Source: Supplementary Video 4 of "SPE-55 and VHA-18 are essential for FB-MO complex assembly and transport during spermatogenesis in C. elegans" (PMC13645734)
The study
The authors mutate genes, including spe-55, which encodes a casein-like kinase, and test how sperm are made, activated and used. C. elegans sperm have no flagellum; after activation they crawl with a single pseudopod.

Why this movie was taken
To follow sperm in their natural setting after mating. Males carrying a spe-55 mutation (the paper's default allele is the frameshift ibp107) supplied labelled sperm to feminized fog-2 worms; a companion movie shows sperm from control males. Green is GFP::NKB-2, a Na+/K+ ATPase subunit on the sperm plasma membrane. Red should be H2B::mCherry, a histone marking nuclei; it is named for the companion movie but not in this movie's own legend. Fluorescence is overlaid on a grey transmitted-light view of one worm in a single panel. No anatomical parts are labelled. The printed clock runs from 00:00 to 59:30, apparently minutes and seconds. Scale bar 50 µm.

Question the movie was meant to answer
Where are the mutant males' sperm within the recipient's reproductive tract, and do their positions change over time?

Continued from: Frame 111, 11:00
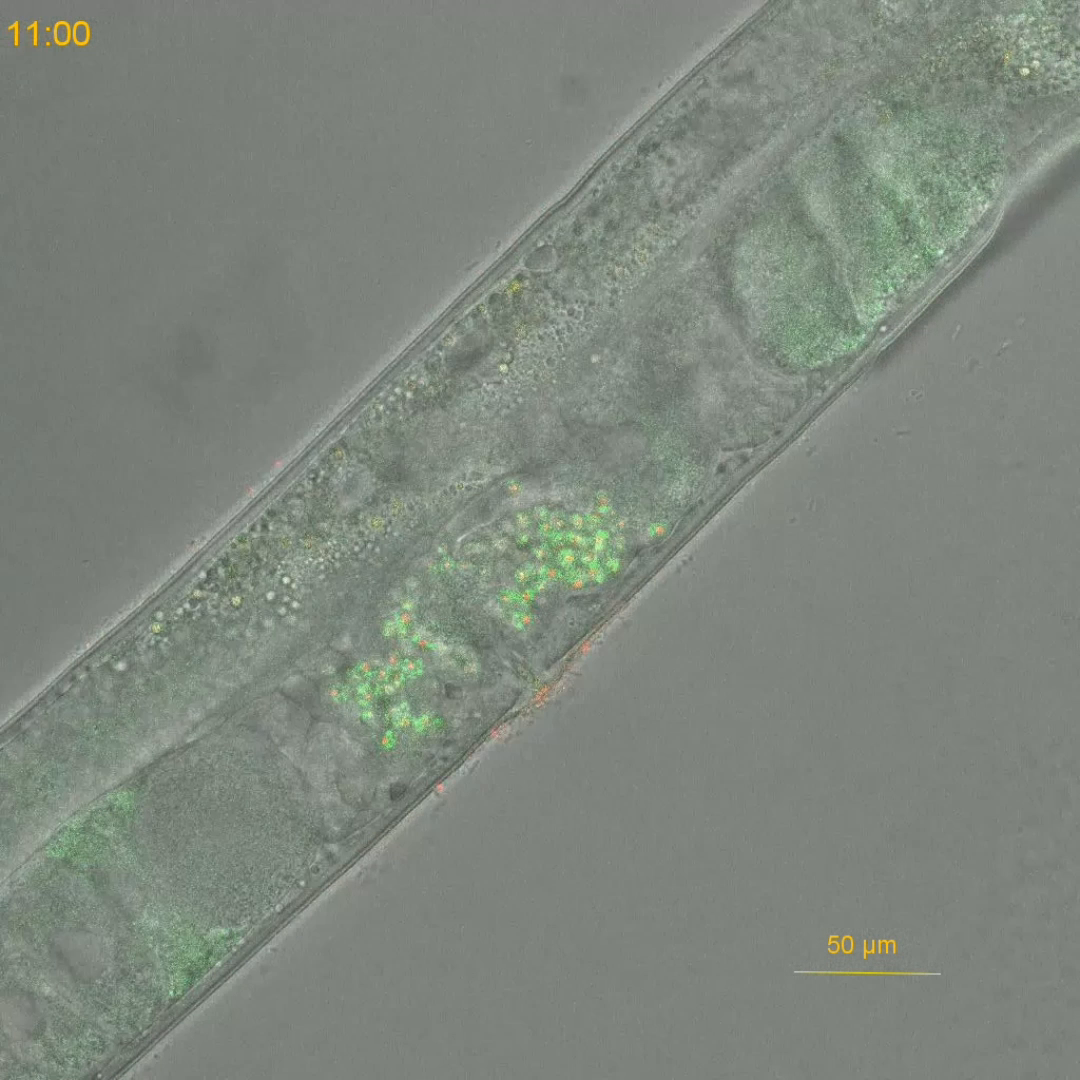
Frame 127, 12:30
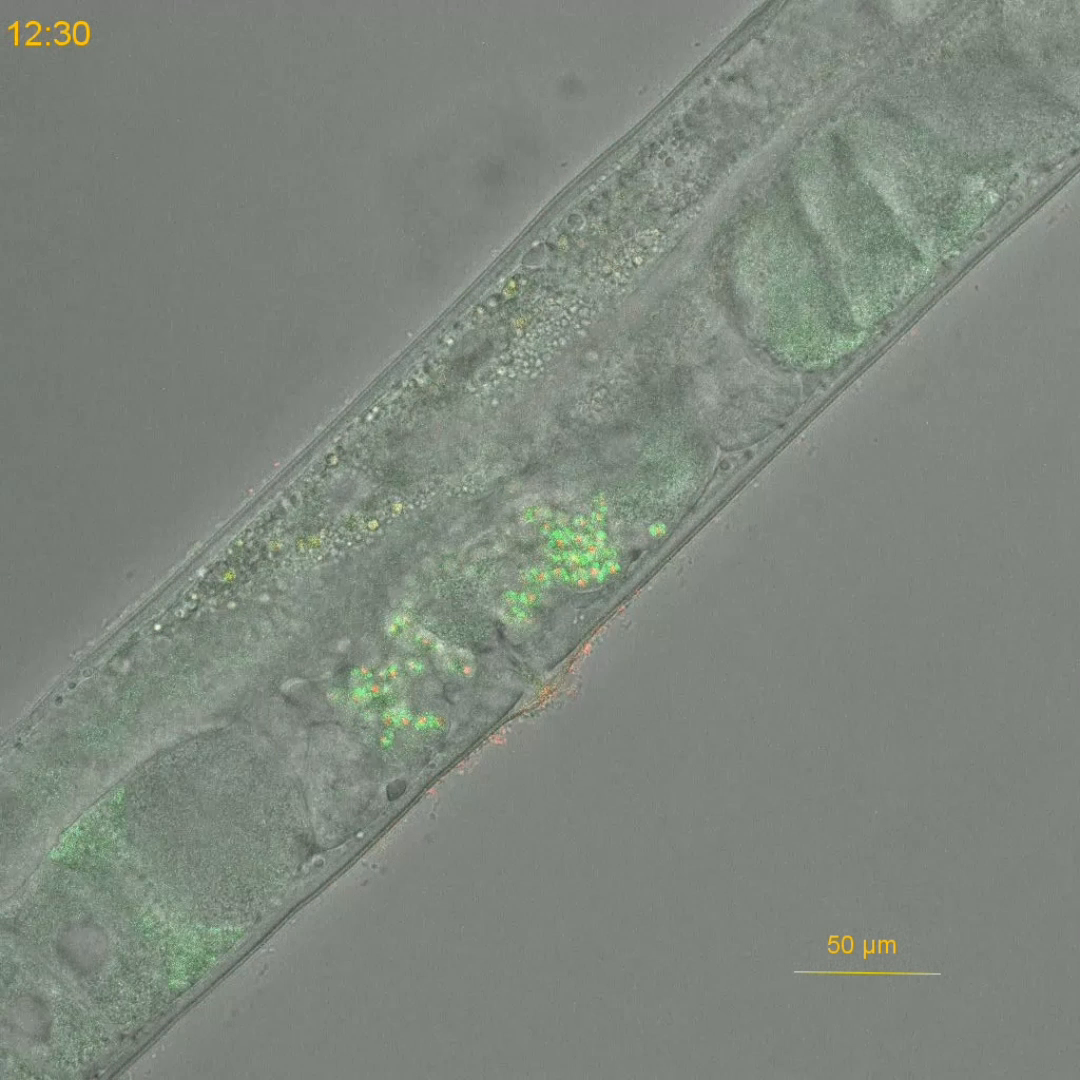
The *spe-55* mutant sperm stay where they are in the uterus for another 90 seconds. With the plane nearly steady, this is a cleaner test of motility than most earlier intervals. The lone sperm beyond the upper group can be followed throughout and holds its place near the body wall. Cells along the vulva-facing edge of the lower group also keep their positions, so these individuals are not crawling persistently. The slight thinning along the upper group's gut-facing edge is not accompanied by any cells appearing nearer the oocytes, and probably reflects a small change in depth.

The body wall beside the upper oocytes was indented at 11:00 and is straight by 11:30, so the worm itself flexed. Its movements probably caused some of the plane changes I attributed to focus alone.

Both oocyte rows stay in place without ovulating. The rounded lower oocyte still shows no nucleus, while two oocytes behind it show nucleus-like areas, again consistent with maturation but not proof.

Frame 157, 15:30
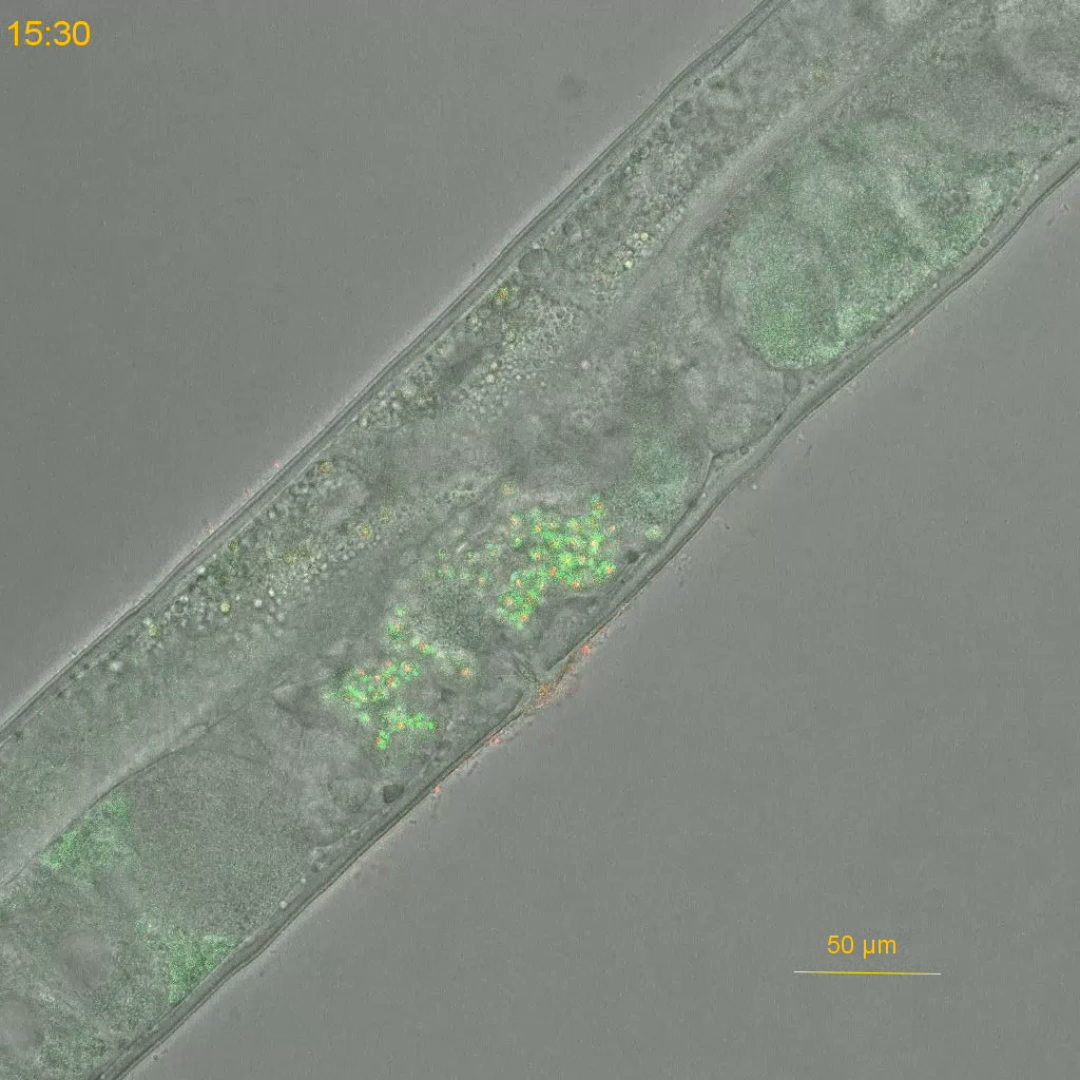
The *spe-55* mutant sperm stay in the uterus for another three minutes, still without advancing toward either oocyte row. The lone sperm beyond the upper group is the best test: it stays beside the body wall throughout, shifting by less than about a cell width. With the earlier interval, that makes some four and a half minutes without real travel. A persistently crawling sperm should have covered many cell lengths, so this cell is probably immobile or making no productive progress.

The worm flexes again, with the body wall beside the upper oocytes indenting at 14:00, relaxing, and indenting again at 15:30. Sperm return to nearly the same arrangement after the first flex, so body movement is not carrying them along the tract. The fuller upper group at 15:30, with fainter cells toward the gut, appears in the same step as the second flex and probably reflects a changed depth.

Neither row ovulates. The first lower oocyte still shows no nucleus while the one behind it keeps a visible nucleus, so the first nucleus is broken down or lies at another depth. This movie plane cannot tell which.

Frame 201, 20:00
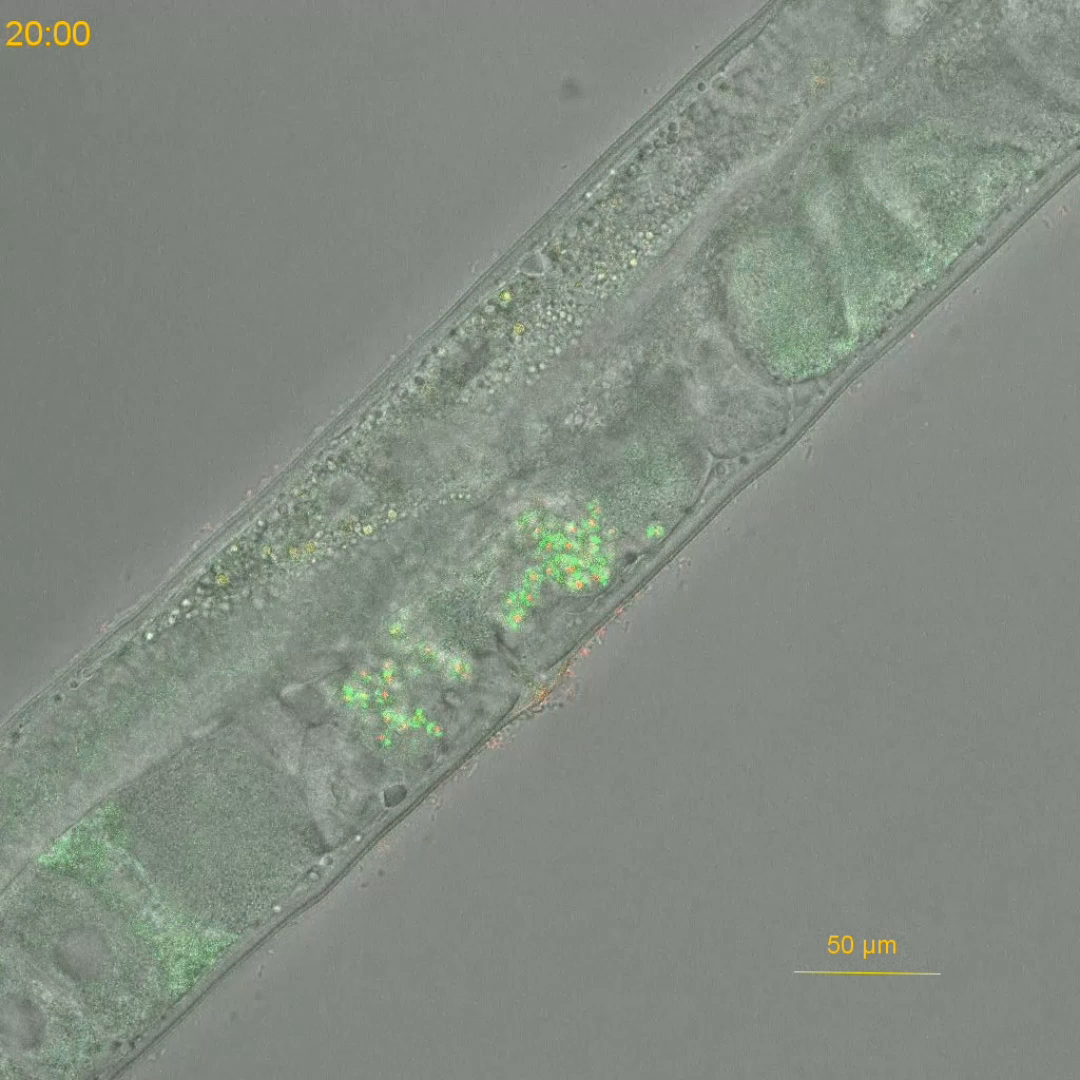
The *spe-55* mutant sperm remain in the uterus, and neither group gains ground toward the oocytes in these four and a half minutes. The lone sperm beyond the upper group holds its place beside the body wall, so it has now gone about nine minutes in view without real travel. The dense upper cells and the edge of the lower group also keep their arrangement. The fainter cells toward the gut fade by 20:00, probably because the plane shifted, as granules and oocyte outlines sharpen with it. The folded tissue before the upper oocytes, probably spermatheca, still contains no visible sperm.

The worm straightens by 16:00 and flexes briefly around 18:30, without displacing the sperm along the tract.

The first lower oocyte still shows no nucleus although its neighbours' nuclei stay visible. In normal worms, ovulation follows nuclear envelope breakdown within several minutes; more than twelve have passed since I first missed this nucleus. A maturation reading is therefore weaker: its nucleus may have moved out of plane, or ovulation may be delayed.

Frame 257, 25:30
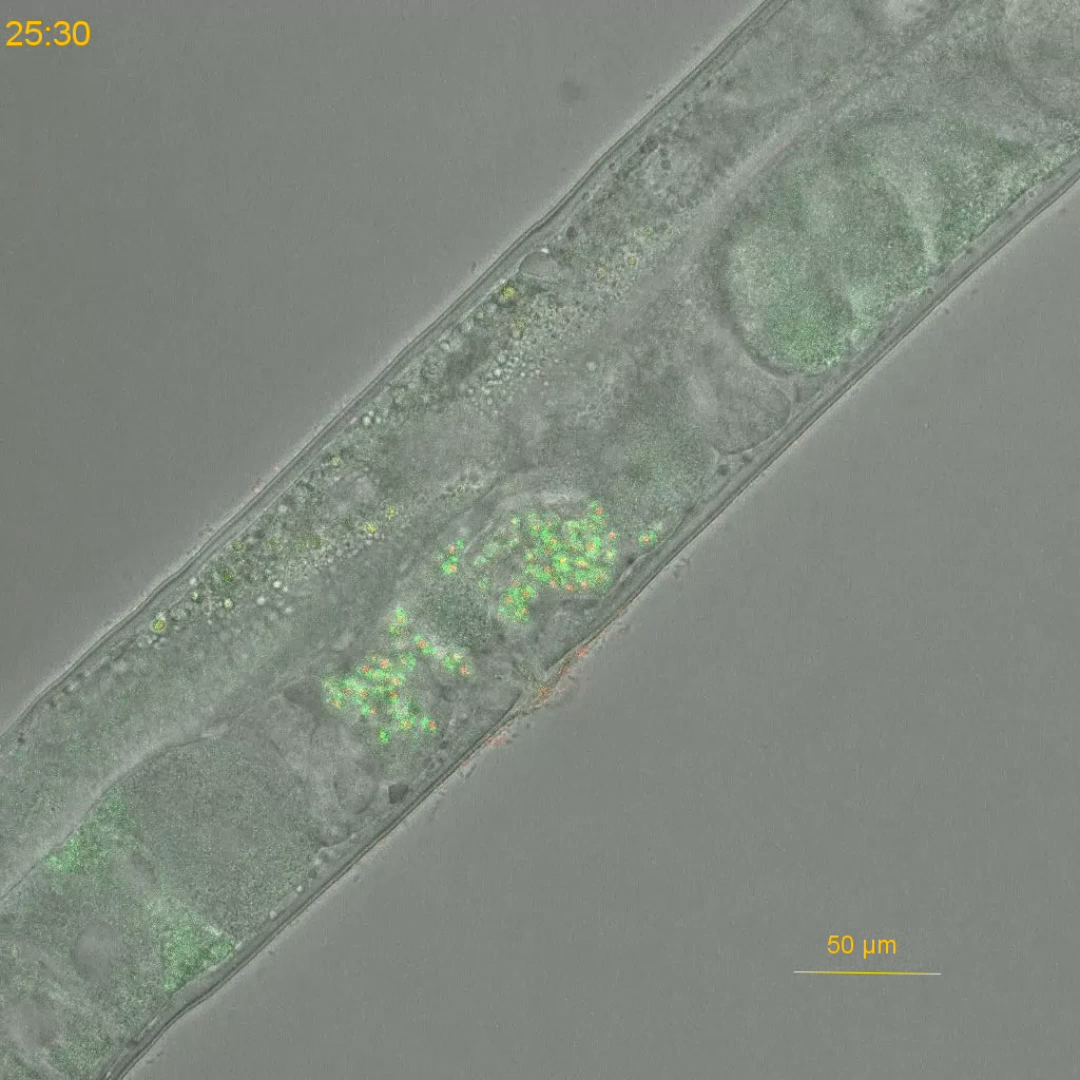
The *spe-55* mutant sperm stay in the uterus for another five and a half minutes, with neither group advancing toward its oocytes. The dense upper cluster keeps its leading edge. The lone sperm beside the body wall just beyond it proves to have a close neighbour: at 22:30 two sperm lie side by side there, one on each side of the old position. From 23:00 the one nearer the cluster, with a clear nuclear spot, stays bright while the other fades. Neither lies more than about a cell width from where the lone sperm was, so the pair gives no sign of travel, but it is uncertain which of the two was followed before.

More sperm come into view along the gut-facing side of the upper group and in the lower group. They show at 22:30, recede at 23:30 and return by 24:30, along with changes in the gut granules and slight flexing of the worm. The plane is therefore probably sampling other layers of the pool, although local shuffling is possible. A curved boundary, probably uterine wall, now borders the upper group, supporting retention in the lumen.

The probable spermathecal regions still show no sperm. The first lower oocyte has neither shown a nucleus nor ovulated, further weakening the case for normally timed maturation.

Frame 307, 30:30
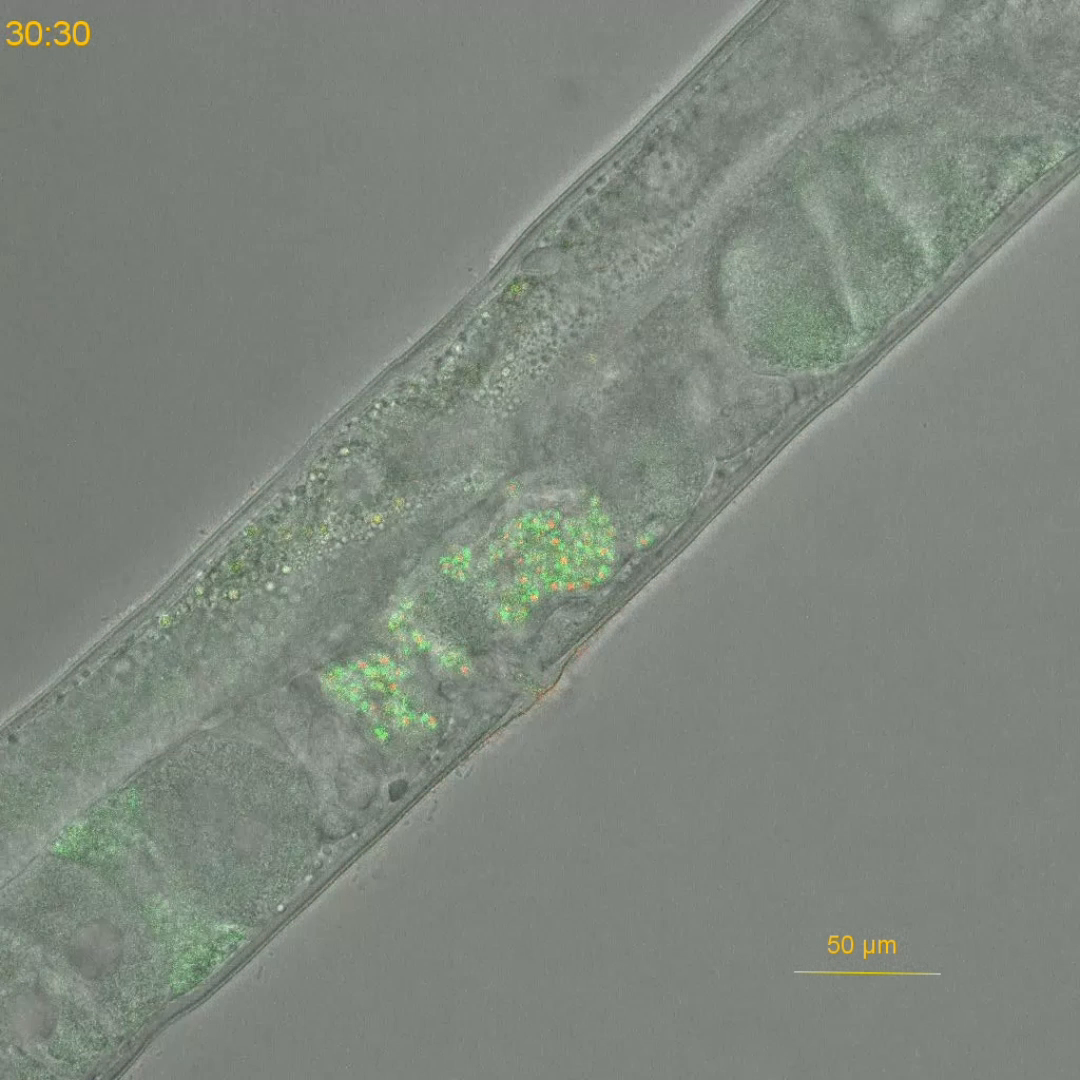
The *spe-55* mutant sperm remain in the uterus for another five minutes, and the whole pool keeps its shape instead of streaming toward either oocyte row. The upper group gradually looks fuller and its front rounds out, but that front gains no real ground. Boundaries between the upper oocytes sharpen over the same minutes, so the plane is probably drifting into a denser layer, although slight settling is possible. The sperm ahead of it beside the body wall, the nearer of the earlier pair, stays within about a cell width.

By 27:00 a compact spot, presumably H2B::mCherry, lies along the gut-facing uterine wall and then holds its place. A sperm with a GFP::NKB-2 outline lay at nearly the same spot at 02:00 and 11:00, so this is probably that sperm mostly out of plane, and another cell that has not travelled.

Between the upper group and its oocytes lies rounded tissue with faint diffuse signal, perhaps the spermatheca–uterus junction; no sperm appear in or beyond it. Flexing around 28:00 does not redistribute the sperm. From about 29:00 vague smooth areas show in the first lower oocyte, too ill-defined to call a nucleus. Neither row ovulates.

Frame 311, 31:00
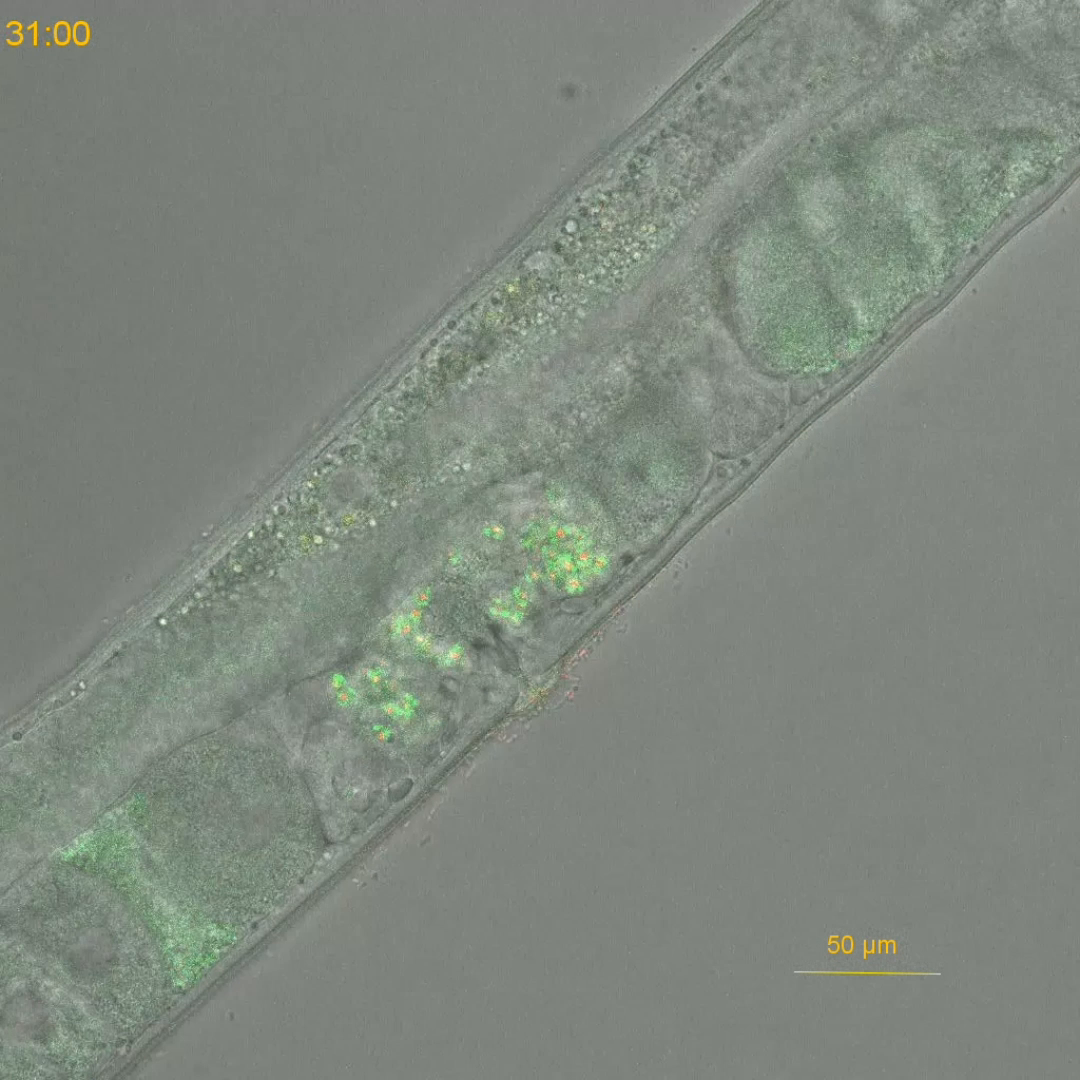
The *spe-55* mutant sperm remain in the uterus, and the apparent loss of cells over these 30 seconds is best explained by a new depth through the same pool. The upper group shrinks to a compact cluster, the lower one breaks into small clumps and the lone sperm beside the body wall disappears, but no sperm appear closer to either oocyte row. The gut granules and uterine outline change in the same step, and the vulval cleft sharpens, so the cells need not have dispersed. The lone sperm's track is now interrupted; a cell reappearing there could be a different one.

This plane shows a continuous uterine boundary around the upper group and granular, sperm-poor material between the groups, supporting retention in the lumen. The bright patch at the vulva now resolves partly into small rod-like particles outside the cuticle, perhaps bacteria or debris. The rounded lower oocyte still shows no nucleus, and neither row ovulates.

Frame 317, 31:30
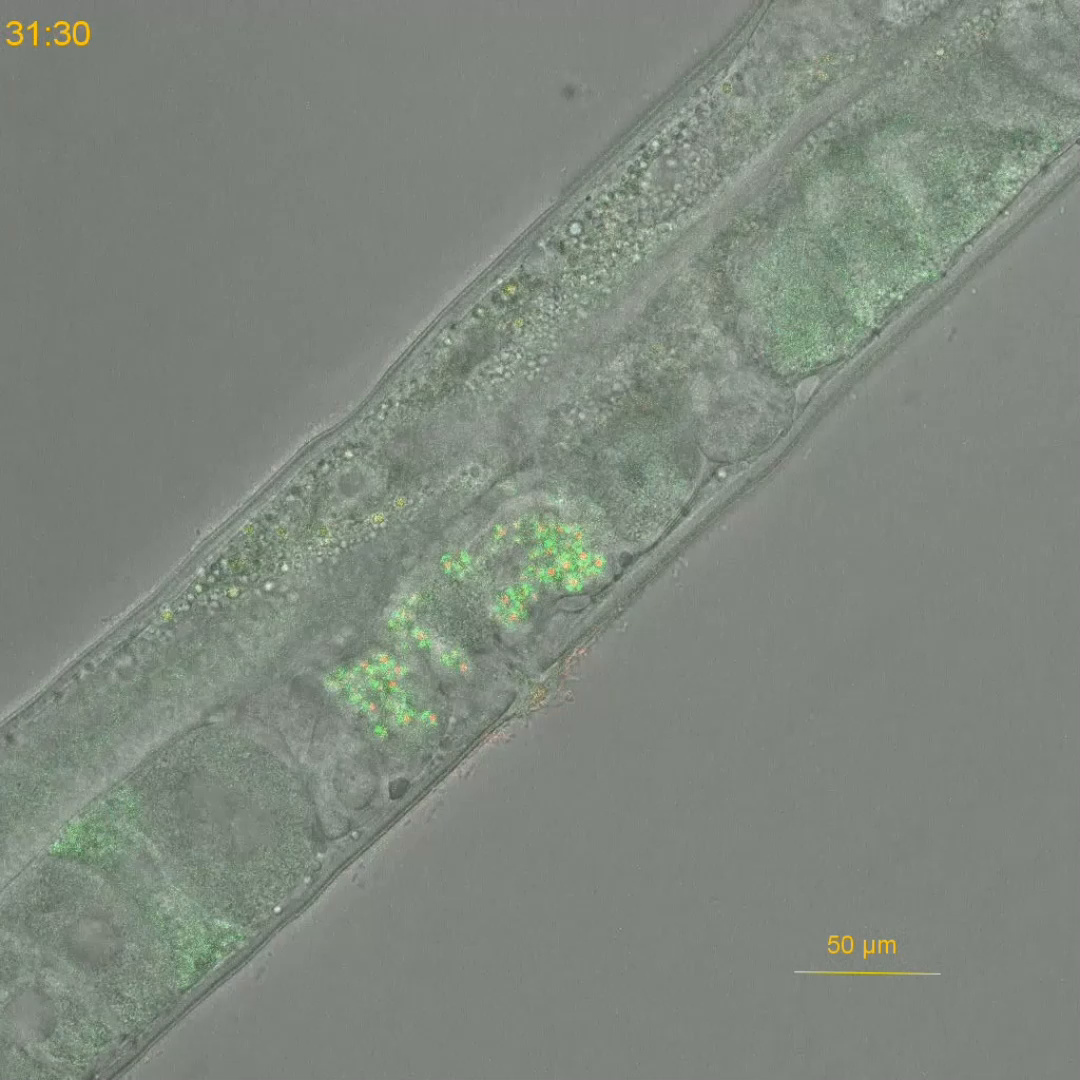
The *spe-55* mutant sperm are still held in the uterus, and the previous interval's apparent loss of cells has now reversed, which supports reading it as a depth change rather than dispersal. The lower group refills from small clumps into one dense cluster, and the upper group fills out along the uterine wall, all in a single step as the worm flexes its gut-side body wall and the gut granules change. Crawling would not rebuild both groups so abruptly. The sperm bridging the groups and the cell at the lower group's vulva-facing edge keep nearly the same places, so the flex has not carried them along the tract.

Neither group gains ground toward its oocytes, and the probable spermathecal regions show no sperm. The lone sperm beside the body wall has not reappeared, so its track stays broken.

The first lower oocyte again shows faint, smoother areas. If one of them is its nucleus, the earlier maturation reading was wrong, but the boundaries are too vague to settle it. Neither row ovulates.

